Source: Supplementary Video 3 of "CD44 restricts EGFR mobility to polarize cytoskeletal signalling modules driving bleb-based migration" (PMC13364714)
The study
The authors squeeze human metastatic melanoma cells (A375M2) into a low-adhesion space 3 µm high, where they push out membrane blebs, and study how growth factor signalling relates to bleb shape and cell migration.

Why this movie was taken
It is part of the drug tests on EGF receptor (EGFR) signalling. Five panels in one row, labelled left to right: DMSO (vehicle control), Wortmannin (PI3K inhibitor, 100 nM in the paper), Erlotinib (50 nM), Lapatinib (1 µM) and Gefitinib (1 µM), the last three being EGFR kinase inhibitors. Cells were pre-treated with the drug. Surfaces are coated with PLL-g-PEG to prevent adhesion. Images are phase contrast, with no fluorescent marker; background and contrast differ between panels. The paper calls blebs round and transient (under 1 min) or elongated; a single elongated bleb is 'dynamic' if it lasts under 25 min and a 'leader bleb' if longer. Images were taken every 1 min; the printed clock runs from 0 to 50 min. Scale bar 25 µm.

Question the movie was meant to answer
Does inhibiting PI3K or EGFR kinase activity affect the blebs and movement of confined cells, and if so how?

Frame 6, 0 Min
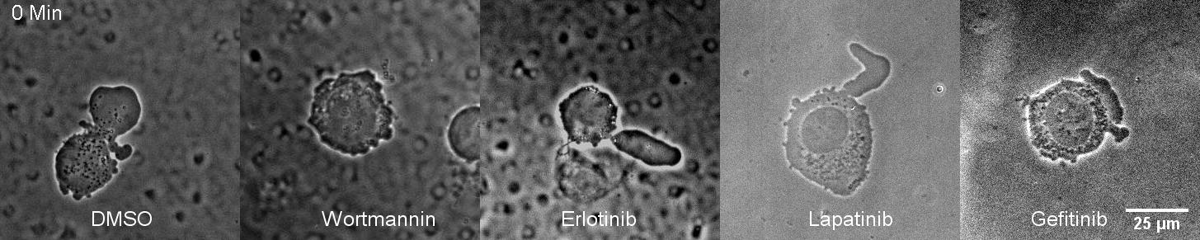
These melanoma cells are squeezed to 3 µm on a non-adhesive coating, so they cannot crawl by gripping the surface and push out blebs instead. In confined cells generally, myosin II contracts the cortical actin and pressurises the cytoplasm. Where membrane detaches from cortex, or the cortex breaks, cytosol inflates a bleb. A new cortex then forms beneath the membrane and either retracts the bleb or, in a persistent leader bleb, flows rearward and can drive movement by friction. The test is whether EGFR kinase activity, or PI3K, which can act downstream of it, helps blebs elongate, persist and move the cell.

The drugs were already on board, so this is not an untreated baseline. The DMSO cell has inflated one large bleb, smooth and organelle-poor beside its granular body, with a smaller one at the neck. The wortmannin cell has only short blebs around its rim, suggesting pressure is released at many sites with none dominating. Large blebs still form with EGFR inhibitors: a bent one in lapatinib, one hugging the body in gefitinib beside a small lobed bleb, and an elongated one in erlotinib, though an adjoining paler cell makes its owner uncertain. One frame cannot reveal bleb lifetime or migration, and each condition shows essentially one cell.

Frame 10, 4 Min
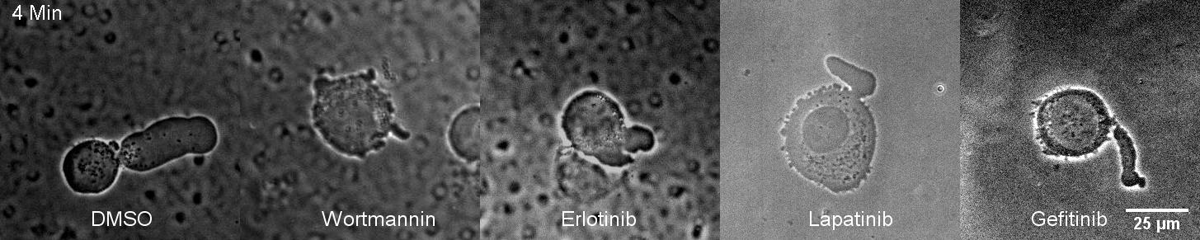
The blebs are now competing for one pressurised cytoplasm. In DMSO, the large bleb empties within about three minutes while the small neck bleb inflates into one elongated bleb nearly 40 µm long. The reassembled cortex probably squeezed fluid from the first bleb into the weaker site. Granules enter the new bleb through the neck and the body becomes smaller and rounder, so contents are moving forward, though the cell has barely travelled.

The gefitinib cell appears to make a similar switch: within a minute its body-hugging bleb is gone and a long bleb leaves the body at the lobed bleb's neck. Either the lobe took over the fluid or the hugging bleb, sharing that neck, swung outward; the one-minute interval cannot separate these. This bleb stays narrow and the body stays put. The erlotinib bleb shortens and merges into the upper cell, which settles its ownership. The lapatinib bleb persists but slowly shortens against a stationary body. The wortmannin cell keeps exchanging small rim blebs without a winner, consistent with PI3K supporting bleb growth, although one cell cannot show that. Four minutes is too short to distinguish dynamic from leader blebs.

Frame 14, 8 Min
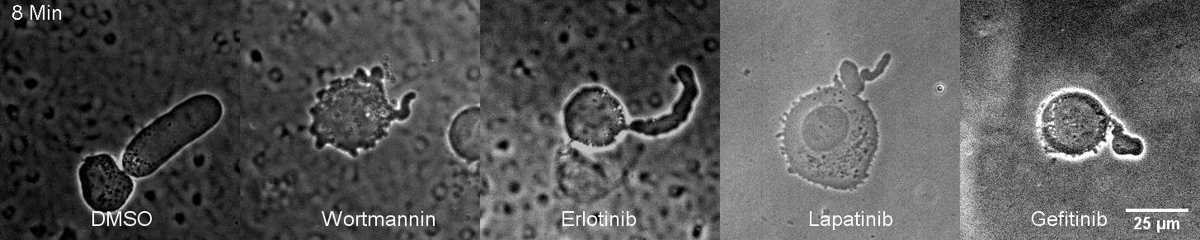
The control cell has settled on one outlet, while the treated cells keep switching or shrinking theirs. In DMSO the elongated bleb persists and straightens into a smooth, broad cylinder, with granules increasingly confined near its base. A rearward-flowing cortex could hold them there, though flow cannot be seen in phase contrast. The body keeps its reduced size and swings about 9 µm around the neck as the bleb's tip swings the opposite way, so this is mostly reorientation so far.

The erlotinib cell nearly resorbs its stub, then pushes out a narrow, curved bleb nearly 40 µm long within about three minutes. Pressure and elongation therefore survive this EGFR inhibitor, at least in this cell; persistence is the open question. In lapatinib, the old bleb shrinks as a small knob on its outer flank is followed within a minute by a thin secondary bleb from that side, probably because its new cortex contracts and forces cytosol through a weak spot. The gefitinib bleb shortens to a squat lobe. Wortmannin produces only a brief thin bleb, then another hooked one. None of the treated bodies clearly travels.

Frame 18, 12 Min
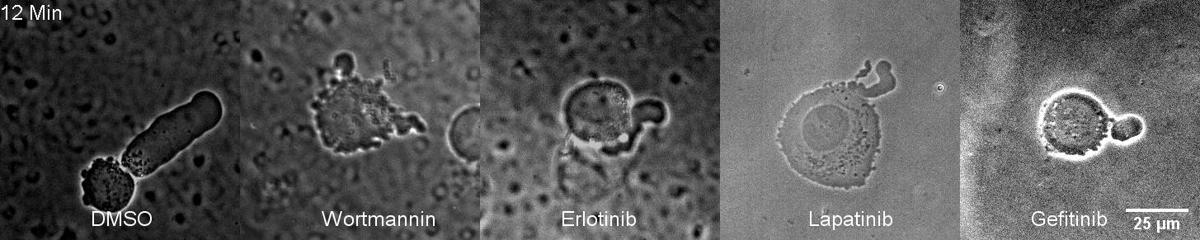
Sustaining a bleb, rather than starting one, now separates the control from the treated cells. In DMSO the elongated bleb keeps its length while its shaft narrows slightly and a smooth, rounded bulge forms at the tip. Probably the shaft cortex contracts and drives cytosol into a weaker, cortex-poor front. Small blebs also dot the body, but none drains the main one, and the cell still barely travels.

The erlotinib bleb shortens steadily from about 40 to 15 µm in four minutes as the body widens, so fluid is apparently flowing back. A thin new bleb then appears beside it. This bleb can elongate but is transient; reassembled cortex probably retracts it. In lapatinib, the old basal bleb almost vanishes while its secondary bleb thickens into a hook, consistent with cytosol passing outward. The gefitinib bleb just rounds up and swings on its neck, and wortmannin still swaps short blebs. The treated bodies stay put.

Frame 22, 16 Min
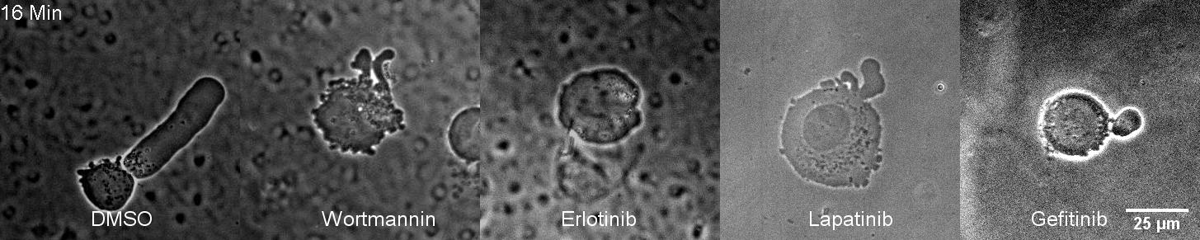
The erlotinib cell has now lost its bleb altogether, whereas the control keeps its own inflated. With erlotinib, the remnant and the thin neighbouring bleb are drawn in within about three minutes, leaving a rounder body with only shallow bulges. Lasting roughly eight minutes, that elongated bleb fits the paper's "dynamic" class. The likeliest cause is contraction of its reassembled cortex, with no new weak site yet taking up the pressure.

In DMSO, the tip bulge evens out into a slimmer cylinder that lengthens slightly to about 50 µm, as if shaft contraction pushed cytosol forward faster than the tip could widen. Granules stay near the neck. This bleb is still too young to call a leader bleb, and the cell gains little ground.

The wortmannin cell pulls in nearly all its larger blebs by 14 min, then sends out two side by side, so it can still build pressure. Lapatinib's secondary bleb shortens and thickens, while gefitinib's small bleb hardly changes: persistence alone does not make a bleb elongate.

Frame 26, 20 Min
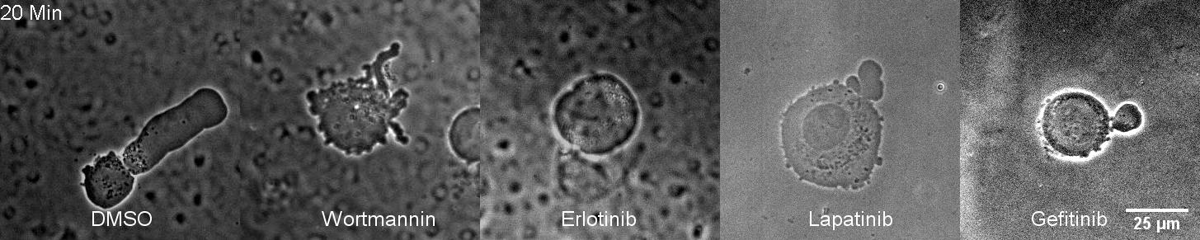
The control bleb is being remodelled without being drained. In DMSO, a waist forms behind the tip by 18 min, the front swells and bends sideways by 19 min, and the shaft partly evens out again by 20 min, with length still near 50 µm. This repeats the earlier tip bulge, so shaft cortex probably contracts locally and pushes cytosol into a softer front. Granules now fill a distinct swelling just beyond the neck. The body barely moves, so persistence has not yet become travel.

The wortmannin cell sends out thin, knobbly blebs at three sites by 18 min, then reshapes or shortens them within a minute or two. Elongation therefore survives PI3K inhibition here, but no outlet takes over. The erlotinib cell is still pressurised: small blebs and then a shallow crescent appear on its rim before it smooths to a near-circle at 20 min. Lapatinib's bleb persists at similar size while its small neighbour shrinks, and gefitinib's is essentially unchanged.

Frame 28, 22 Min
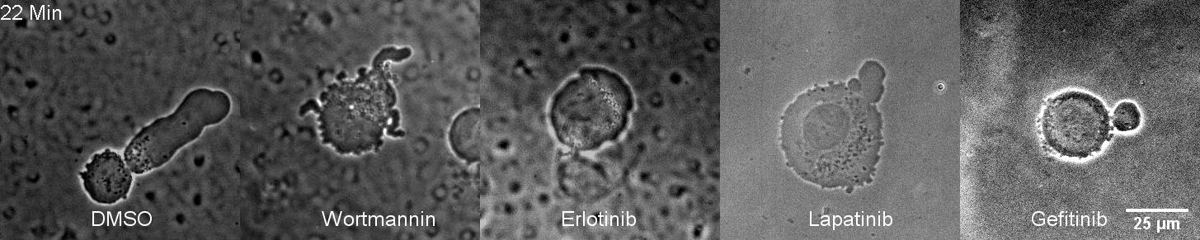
The control cell keeps cycling its leading bleb through the same squeeze-and-bulge sequence without losing it. In DMSO, the bent tip straightens into a slim, tapered front at 21 min, then swells into a rounded knob behind a new waist by 22 min. Cytosol is probably being driven past contracting shaft cortex into a softer tip. At the base, the granule-filled swelling broadens and merges with the shaft while the body stays round, so bleb and organelle-rich cytoplasm now connect more openly. The cell still scarcely moves.

Under wortmannin, outlets keep turning over: the upper knobbly bleb ends in a smoother, bent club, a new hooked bleb appears on the opposite flank, and those on the near side shorten. The erlotinib cell raises another shallow crescent that spreads along its rim instead of projecting, so pressure persists without a focused outlet. The main lapatinib and gefitinib blebs barely change, and their bodies stay put.

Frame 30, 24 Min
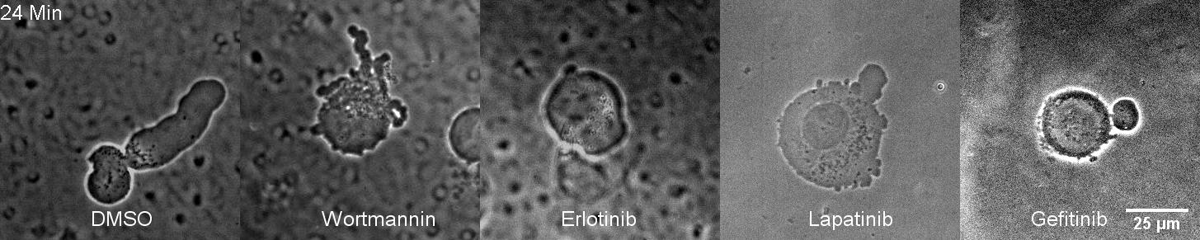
The control cell now bulges on the body side too, but its main bleb keeps its volume. In DMSO, the body elongates away from the neck and its far edge loses its small bumps by 23 min; by 24 min, an indentation separates this smooth, broad lobe from a smaller part beside the neck. Probably the cortex has weakened or detached at the far edge while tightening at the indentation, though contraction of the whole body is possible. The main bleb stays near 50 µm, smoothing into a cylinder and then necking behind its tip again. It is close to the 25-minute leader-bleb threshold, yet still not carrying the cell away.

The wortmannin cell reshapes its upper blebs into a thin, beaded process about 20 µm long, while its opposite hooked bleb shortens. The beads suggest repeated short bursts from newly formed tips. Erlotinib again gives only shallow bulges, yet its round body shifts about 4 µm sideways past its paler neighbour, so movement here does not need a projecting bleb. Lapatinib adds small rim blebs without displacing its main one, and gefitinib's bleb is unchanged.

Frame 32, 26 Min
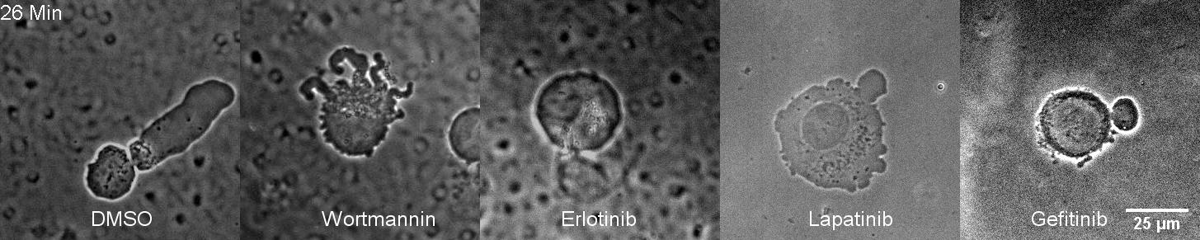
The control cell is tightening around the base of its main bleb while keeping the bleb full. In DMSO, the granule-filled base becomes a small rounded compartment, pinched from both the body and the shaft by 26 min, probably by contractile actomyosin around the neck. This reverses the open connection seen at 22 min and may slow backflow. The tip waist relaxes and the bleb stays near 50 µm; depending on when its inflation is counted, it is now about at the leader-bleb threshold. The body's indentation smooths out after brief small blebs, yet the body stays put.

The wortmannin cell extends thin blebs on three sides by 25 min; within a minute the longest bends into an arch and its neighbours hook, perhaps because new cortex contracts unevenly along each shaft. Erlotinib's cell rounds up again and drifts another 2 to 3 µm the same way. Lapatinib's main bleb persists while small blebs on the opposite flank spread into a broader edge. Gefitinib's is stable despite a tiny rim bleb lengthening.

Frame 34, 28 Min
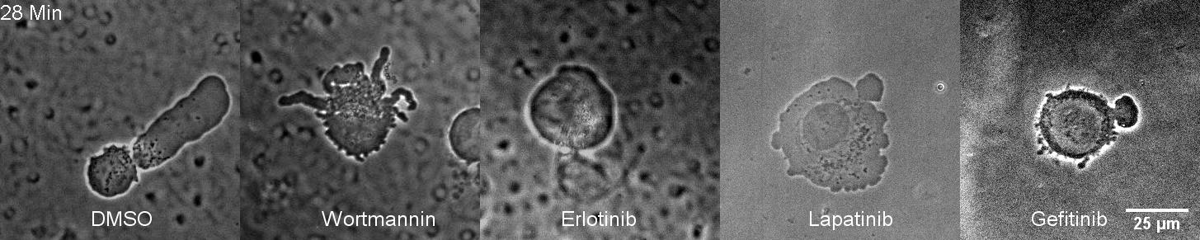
The control cell has reopened its bleb base, so the tightening seen at 26 min was a brief contraction and not a lasting seal. In DMSO, the pinch between the granule-filled compartment and the shaft disappears by 27 min and granules spread into the shaft's base, while the neck at the body stays narrow. The tip bends, then straightens into a rounded cylinder still about 50 µm long. Having been elongated for roughly 25 minutes, this bleb now reaches the leader-bleb threshold, yet the body has crept only about 6 µm toward it since 12 min; probably too little force reaches the surfaces.

The wortmannin cell's arched bleb collapses into a broad lobe by 27 min, as thin blebs lengthen to nearly 20 µm on two other sides and another curls. Pressure is still spread among competitors. Erlotinib's cell raises only broad bulges as it drifts another 2 to 3 µm. Lapatinib's small rim blebs merge into wider lobes beside its main bleb. Gefitinib's main bleb becomes kidney-shaped around a more visible neck, without elongating.

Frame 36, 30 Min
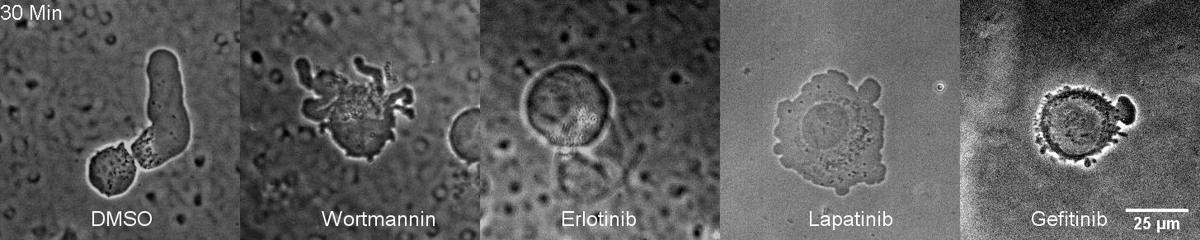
The control cell redirects its leader bleb without starting a new one. In DMSO, the front swings sharply sideways by 29 min. By 30 min most of the bleb points in this new direction, and the elbow has moved from the distal third to near the granular base. Length stays near 50 µm, so the tip is probably extending on its softer side as older shaft cortex contracts and draws back toward the base. Uneven contraction bending the whole shaft would look similar. Granules stay behind the elbow, and the body moves less than 1 µm, so the cell changes direction without travelling.

The wortmannin cell's long blebs curl or shorten while a flank bleb straightens, then knots up within a minute, so no outlet gains a lasting advantage. Erlotinib's bulges flatten into a near-circle whose centre has moved about 12 µm since 20 min, more than the control body has, and a strand now spans the gap to its paler neighbour. Lapatinib's main bleb shrinks slightly as rim lobes form on other sides, perhaps sharing the pressure. Gefitinib's bleb flattens slightly but persists.

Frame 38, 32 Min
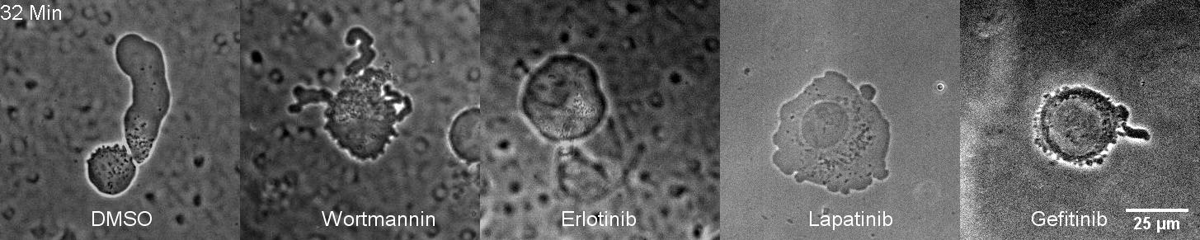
The gefitinib cell finally gives up its long-lived bleb as a new outlet opens beside it. By 31 min a thin bleb appears at the old bleb's lower edge, and by 32 min it reaches about 10 µm while the old one shrinks to roughly half its size. Cortex contraction probably drove cytosol from the old bleb into a weak spot at its edge or on the adjoining rim. The drug therefore does not block new elongation, though the thin bleb's persistence is unknown.

In DMSO, the elbow reaches the base and disappears by 31 min, leaving a straight leader bleb. This supports tip extension with rearward movement of older shaft. The tip then bends again in the same sense as the turn just completed, as granules spread farther up a tapering base, yet the body stays put.

The wortmannin cell extends a knobbly bleb of about 20 µm that curls within a minute, while its flank blebs reshape. Lapatinib's main bleb shrinks to a small knob, leaving broad, shallow rim lobes. Erlotinib's rim bulges only slightly while its body moves 3 to 4 µm, now away from its neighbour.

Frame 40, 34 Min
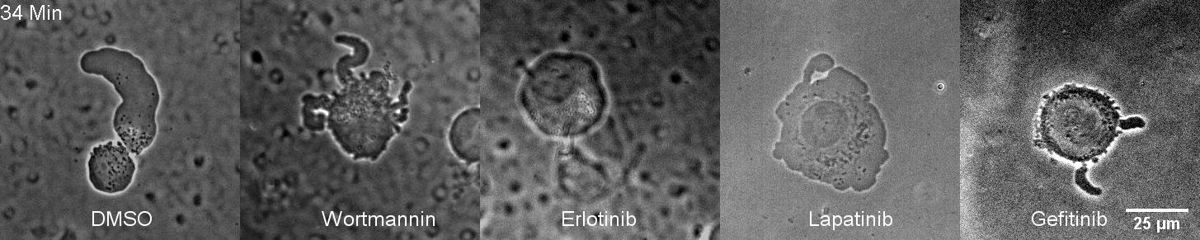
The gefitinib and lapatinib cells replace their old outlets with new ones elsewhere on the rim. With gefitinib, the remnant of the old bleb is gone by 33 min and the thin bleb stays near 10 µm; a tiny knob on another side then becomes a curved bleb of roughly 13 µm within a minute. The thin bleb hardly empties, so the body was probably still pressurised and lost its cortex locally at the knob. In lapatinib, a thin bleb bursts out at 33 min and arches back against the body by 34 min, while the last knob of the old main bleb vanishes. Neither drug stops bleb initiation; commitment to one outlet is what looks weak.

In DMSO, the leader bleb bends sideways along its distal half and slims at the tip, steering again without a rival. Its granular base pinches at 33 min, then widens, and the body stays put. Wortmannin's knobbly bleb survives from 31 min, unfolding sideways and then hooking, while its flank blebs reshape or collapse within a minute. Erlotinib's cell stays round and moves about 2 µm farther from its neighbour.

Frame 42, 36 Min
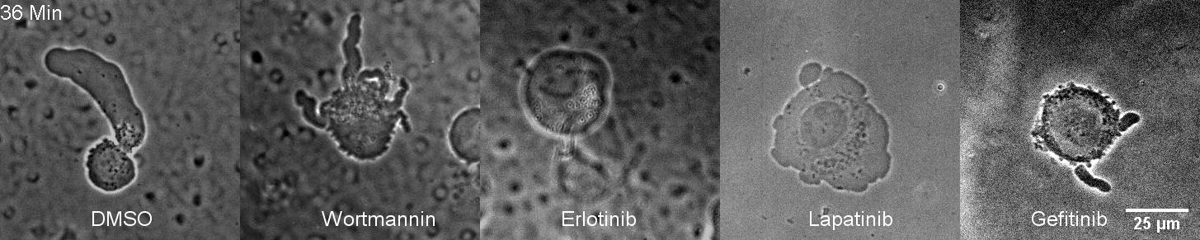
The control cell is steering its leader bleb by growing at the tip again. In DMSO, the distal half widens and pushes out along its new heading by 35 min, then the tip slims by 36 min as the bend shifts toward the base. This repeats the elbow's earlier rearward passage, supporting new tip cortex with older shaft drawn back. Granules gather in a smaller compartment at the neck, and the body still does not follow.

The wortmannin cell straightens its hooked bleb to about 25 µm and, unusually, holds it for a minute. A flank bleb collapses and is replaced by a thin, curved one, so rivals still share the pressure.

In gefitinib, the newer bleb lengthens slightly to about 16 µm and gains a mid-shaft constriction, probably where growth paused. Its neighbour becomes a little squatter, and both persist. Lapatinib's arched bleb draws back into a round knob as rim lobes broaden, so it was short-lived. Erlotinib's cell shows only a shallow bulge.

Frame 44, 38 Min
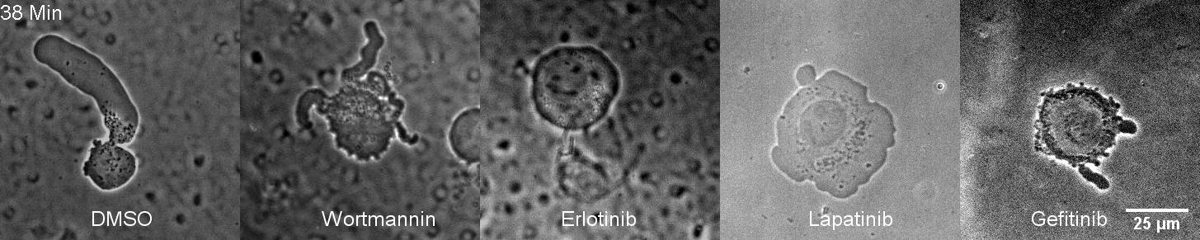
The control cell finishes the turn it began at 35 min, again by building its leader bleb at the front. In DMSO, the tip advances 5 to 7 µm along its new heading while the bend fades toward the base, leaving a straighter bleb of about 50 µm. Granules loosen from their compact cluster into the shaft's base, so the cytoplasm there reconnects. The body bulges slightly but does not follow.

The wortmannin cell loses the straightness it briefly held: its long bleb hooks over by 37 min, then partly straightens with an S-bend. A flank bleb extends outward and curls into an arch within a minute, consistent with uneven cortex contraction on each shaft.

In gefitinib, both blebs shrink slightly; the older one rounds toward a knob and the newer one loses its constriction. They persist without taking over the cytoplasm. Lapatinib broadens one rim lobe by 37 min and keeps it, while its knob shrinks a little. Erlotinib's cell rounds up again as its body shifts 3 to 4 µm without any projecting bleb.

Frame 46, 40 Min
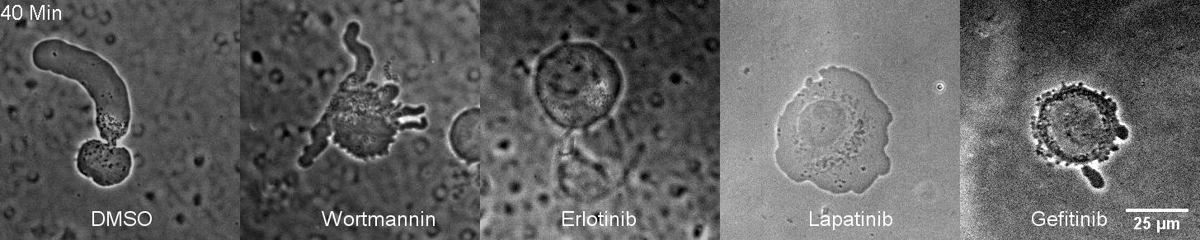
The EGFR-inhibited cells are losing their last projecting outlets, while the control cell keeps its leader bleb full. In lapatinib, a tiny knob appears beside the older one at 39 min; by 40 min it has merged into a rim lobe and the older one is a nub about 3 µm long. Reassembled cortex probably pulled them in, with the cytosol spread around the rim. In gefitinib, the older bleb shrinks to a stub and the newer one shortens to roughly 11 µm, probably also by cortex contraction. Erlotinib's cell stays nearly circular.

In DMSO, the leader bleb curves along its distal half without a clear tip advance, so uneven shaft contraction fits this bend better than the tip growth inferred earlier. Granules collect behind a tightened neck, and the body widens but does not follow.

The wortmannin cell collapses its flank arch by 39 min, then extends a straighter bleb there. Two parallel blebs of about 10 µm emerge on the opposite side. Its longest bleb, by contrast, has kept the same base for about nine minutes while bending, so it holds one outlet while rivals turn over around it.

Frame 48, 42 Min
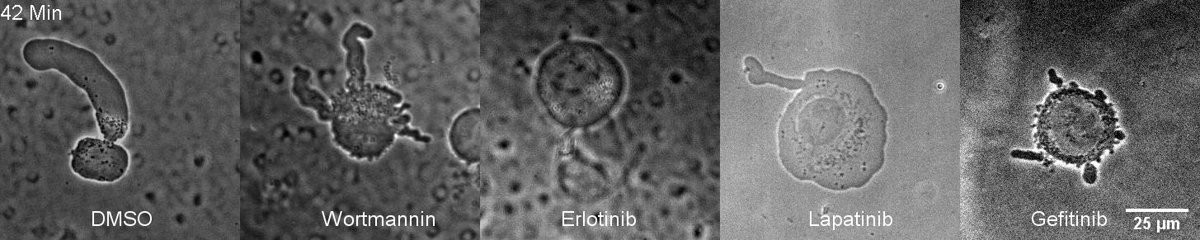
The EGFR-inhibited cells restart blebbing, so their shrunken outlets at 40 min did not mean lost pressure or lost bleb initiation. In lapatinib, a thin bleb emerges at or beside the last nub, reaching about 10 µm by 41 min and about 25 µm with a bent, swollen tip by 42 min. The rim lobes flatten meanwhile, so the contracting body cortex is probably driving their cytosol through this weak spot. In gefitinib, a short bleb appears by 41 min and partly retracts as a straight one of about 12 µm emerges elsewhere; the two older blebs shrink further. Whether any persists is unknown.

In DMSO, the leader bleb's tip advances about 4 µm while the body shifts slightly, mostly pivoting at the neck.

The wortmannin cell's straight flank bleb gives way to a hooked, then knobbly one pointing elsewhere, by swinging or replacement; one of the parallel pair thins and lengthens. Erlotinib is unchanged.

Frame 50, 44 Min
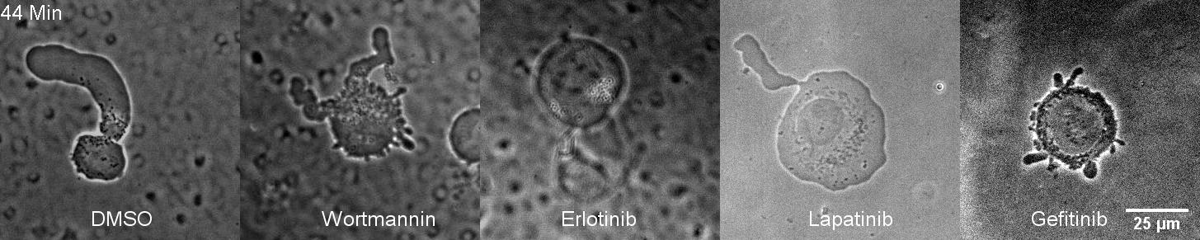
The lapatinib cell is now feeding one outlet, as the control has done since its first minutes. Its new bleb lengthens from about 25 to 30 µm by 43 min, then stops lengthening as its middle widens and its neck thins by 44 min. Its area grows by about a fifth in that last minute, so cytosol has probably moved outward past a contracting neck. This is its longest recent bleb, though only about three minutes old, so its persistence is untested and the body stays put.

In DMSO, the leader bleb folds into a sharper elbow without advancing its tip, so uneven shaft contraction fits better than tip growth. The granular base narrows and the body rounds up with small rim blebs.

The wortmannin cell bends its longest bleb sideways at 43 min, then redirects the tip outward into a zigzag; a flank bleb swings and hooks, and those opposite shrink to stubs. In gefitinib, the straight bleb shortens and thickens to roughly 8 µm, while a thin bleb emerges beside an older stub by 44 min. Pressure again shifts between outlets. Erlotinib is unchanged.

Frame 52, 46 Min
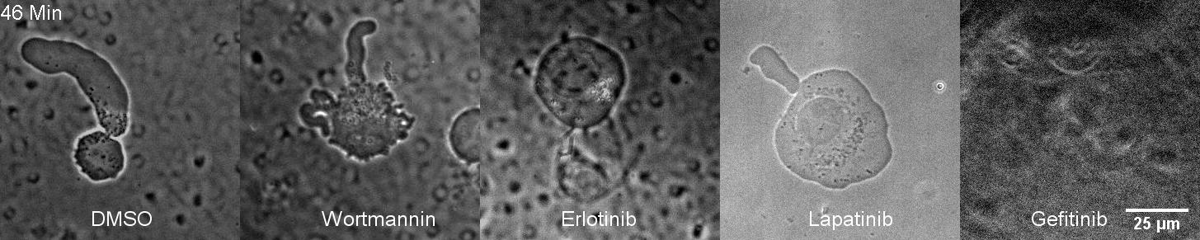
The lapatinib cell packs its new bleb into a shorter, thicker form without clearly emptying it. The bleb shortens from about 30 to 25 µm over two minutes as its thin stalk widens and is absorbed into the shaft, while the neck at the body stays narrow. Its area falls by less than a tenth, so shaft cortex has probably contracted lengthwise and moved cytosol within the bleb more than back into the body. A rim lobe bulges on the far side of the body at the same time, so the body is still pressurised.

In DMSO, the leader bleb's sharp elbow opens by 45 min, then bends slightly again with little change in length. This quick reversal favours shaft contraction and relaxation over tip growth, and the body stays put.

The wortmannin cell straightens its zigzag bleb to about 25 µm by 45 min, but the tip hooks within a minute as a flank bleb curls back on the body. In gefitinib, the thin bleb lengthens and arches by 45 min while the straight one shrinks to a knob; at 46 min the panel loses focus, so the cell's disappearance is not biological. Erlotinib is unchanged.

